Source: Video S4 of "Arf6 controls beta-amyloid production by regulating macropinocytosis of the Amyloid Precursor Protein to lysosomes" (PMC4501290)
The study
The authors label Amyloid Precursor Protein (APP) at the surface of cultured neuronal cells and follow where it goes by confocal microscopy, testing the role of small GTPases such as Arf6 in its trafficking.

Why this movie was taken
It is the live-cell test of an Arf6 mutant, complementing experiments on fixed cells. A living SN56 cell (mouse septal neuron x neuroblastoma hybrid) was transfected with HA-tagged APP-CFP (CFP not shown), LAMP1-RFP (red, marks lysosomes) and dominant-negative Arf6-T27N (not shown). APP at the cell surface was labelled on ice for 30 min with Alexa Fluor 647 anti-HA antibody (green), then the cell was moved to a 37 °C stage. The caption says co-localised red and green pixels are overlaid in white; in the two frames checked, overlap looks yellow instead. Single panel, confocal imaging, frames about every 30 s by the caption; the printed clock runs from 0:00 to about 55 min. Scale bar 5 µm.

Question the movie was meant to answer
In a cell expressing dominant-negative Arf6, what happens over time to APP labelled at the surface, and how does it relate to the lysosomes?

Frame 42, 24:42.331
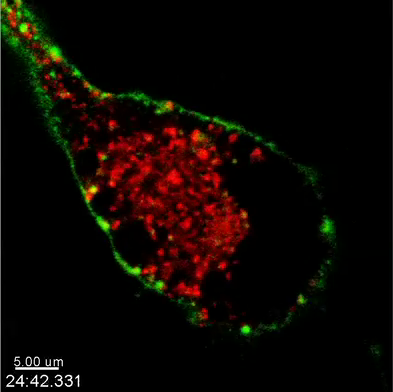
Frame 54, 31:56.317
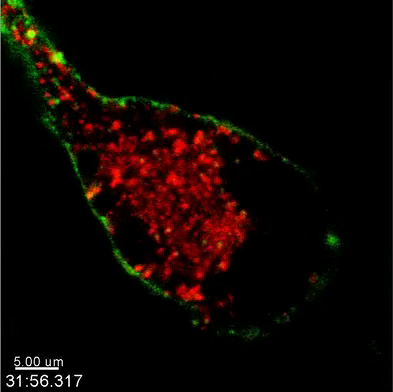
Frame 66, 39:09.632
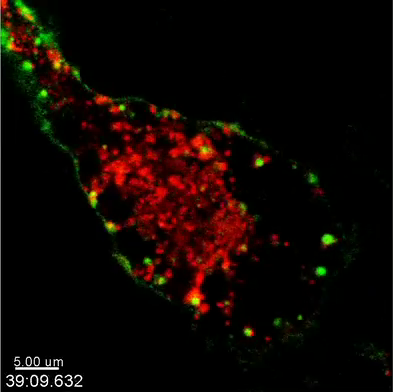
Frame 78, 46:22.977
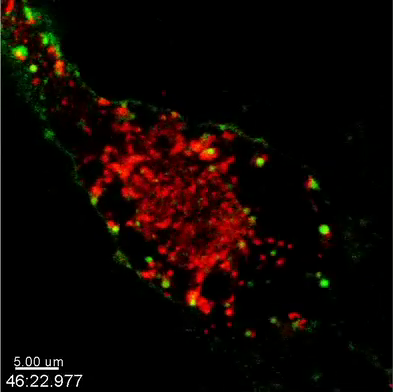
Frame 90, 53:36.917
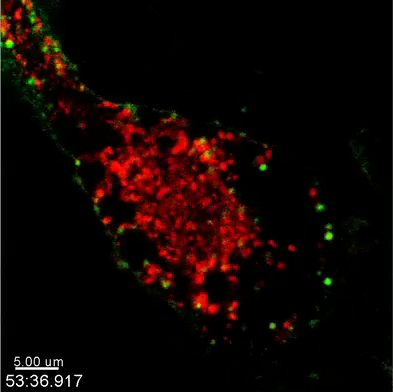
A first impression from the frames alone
The APP and LAMP1 pair reverses its orientation, so APP ends on the membrane side. At 20-27 min (frames 35-45), APP sits on the inner side of this pair and LAMP1 lies nearer the rim. After APP becomes diffuse (about frames 48-56), it brightens again on the membrane side. LAMP1 lies inward from about frame 64 to the end, when the APP spot is at the rim. The notes describe separation but not this reversal. Inference: APP may be sorted off a late endosome and sent back toward the surface. Alternatively the docked pair rotated, or an unrelated APP endosome replaced the first one. A return route would matter because it would make low lysosomal accumulation partly an export effect rather than only failed delivery.

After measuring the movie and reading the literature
Two paired spots swap sides near cell edge
In one pair of spots in one living cell, labelled APP lies on the inner side of a lysosome-marker spot at about 20-26 min and on the outer side at about 46-55 min, but the focus jumps in between, several bodies are involved, the one neighbouring pair measured swaps the opposite way, and nothing shows APP returning to the surface.

What cannot be tested comes first. Whether the same two bodies are seen throughout needs stacks in depth, and whether APP reached the surface needs a surface quench. Neither exists. All that follows rests on one pair and one neighbour in one cell.

Blocking Arf6 is said to hold surface-labelled APP in large bodies at the cell edge. The first reader saw one APP/LAMP1 pair apparently turn round, leaving APP on the membrane side, and suggested export.

The two end states are there. In frames 35-45 the brightest APP lies deeper than the brightest LAMP1 in 11 of 11 frames, although a measure that includes the bright membrane gives only 7 of 11. In frames 77-93 APP lies nearer the membrane in 17 of 17, by about 0.8 um, and also further along the rim.

The path between is not a single turn. The inner APP body dims at frame 49. This is local: none of 17 other APP spots dims as much. That counts against my first idea that focus explained it. APP then brightens again on the inner side, not the membrane side. Between frames 56 and 57 the whole picture jumps, and 11 of 17 other spots gain strongly in brightness, as a refocus would cause. The LAMP1 peak changes place and two APP bodies are visible. Over the next six frames, with no jump, the deep one goes and APP is left at the rim with similar total signal. So some true movement occurred.

The best reading, about 65%, is local rearrangement in a cluster of several bodies, seen through a section that also shifts. Rotation of one pair has about 20%, replacement by another APP body 10%, and return to the surface 4%. The outer spot remains compact for about six minutes after frame 77 before it dims, and the flanking membrane does not brighten. The neighbouring pair goes the other way, APP outer in 11 of 11 early frames and inner in 15 of 15 late frames. It is an imperfect control, because its APP ends near a different LAMP1 body, and two pairs cannot give a rate.

The paper does not report this. Fig. 10 shows the same cell only to 16 min, and Figs 7 and 8 are fixed at 15 min. Shifting contacts between late endosomes and lysosomes are known, as is APP recycling. What is left is one side-swap without a mechanism, and a warning against following bodies across frames 56-57.

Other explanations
1. True rotation or sliding of one docked pair, about 20%. For: gradual in-plane change at 57-63 with similar total green. Against: two APP peaks at once, dim phase 49-54, LAMP1 position changes at 57. Untested: identity in depth.
2. An unrelated APP body replaced the first, about 10%. For: local loss at 48->49; a rim APP peak coexists with the inner one at 57-61. Against: APP reappears at 55-57 near where it was lost; no new body is seen arriving at 61-64.
3. APP sorted off a late endosome and returned toward the surface, about 4%. For: net outward position in this 1 pair and late dimming. Against: discrete spot for about 6 min after 77, no matching rim rise, opposite swap in the other pair. The decisive test, a surface quench or acid strip, cannot be run; just under and on the membrane look alike here.
4. Channel misregistration, noise or scaling, under 1%. Against: 17 of 17 frames agree while the neighbouring pair has the opposite sign at the same time.

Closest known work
PMC4501290 (source, opened): same cell; APP held in large rim structures. Differs: no pair orientation, this cell shown to 16 min only.
PMC5026700 (opened, passages; nearest for the dynamics): live kissing, fusion and budding between late endosomes and lysosomes in NRK cells, with several lysosomes often very near one endolysosome. Same: repeated contact and rearrangement. Differs: dextran cargo, no Arf6, no position relative to the membrane.
PMC8885486 (opened, passages; nearest for the export idea): SORL1 level alters APP recycling at the recycling endosome and traffic to the surface in human neurons. Differs: population assays, not one docked pair, no Arf6 block.
PMC11126852 (opened, passages): Rac1, Cdc42 and RhoA in APP macropinocytosis, LAMP1 co-localisation only.
PMC8186482 (not opened, abstract): tethering of late endocytic organelles.
Left as new: one side-swap of one APP/LAMP1 cluster under Arf6-T27N, with no mechanism shown.

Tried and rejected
First tracking box for the main pair was too low ('upper'): discarded. The neighbouring-pair box in a check clipped the LAMP1 spot at its top edge: redone in a check. The a check membrane line failed at 71-78: a check used. My earlier idea that the dim phase at 49 was a section change of the whole cell was tested and failed (0 of 17 other puncta dimmed). Global misregistration rejected. APP spread into flanking rim tested and not found. Matching the description to the neighbouring pair rejected: it runs the opposite way.

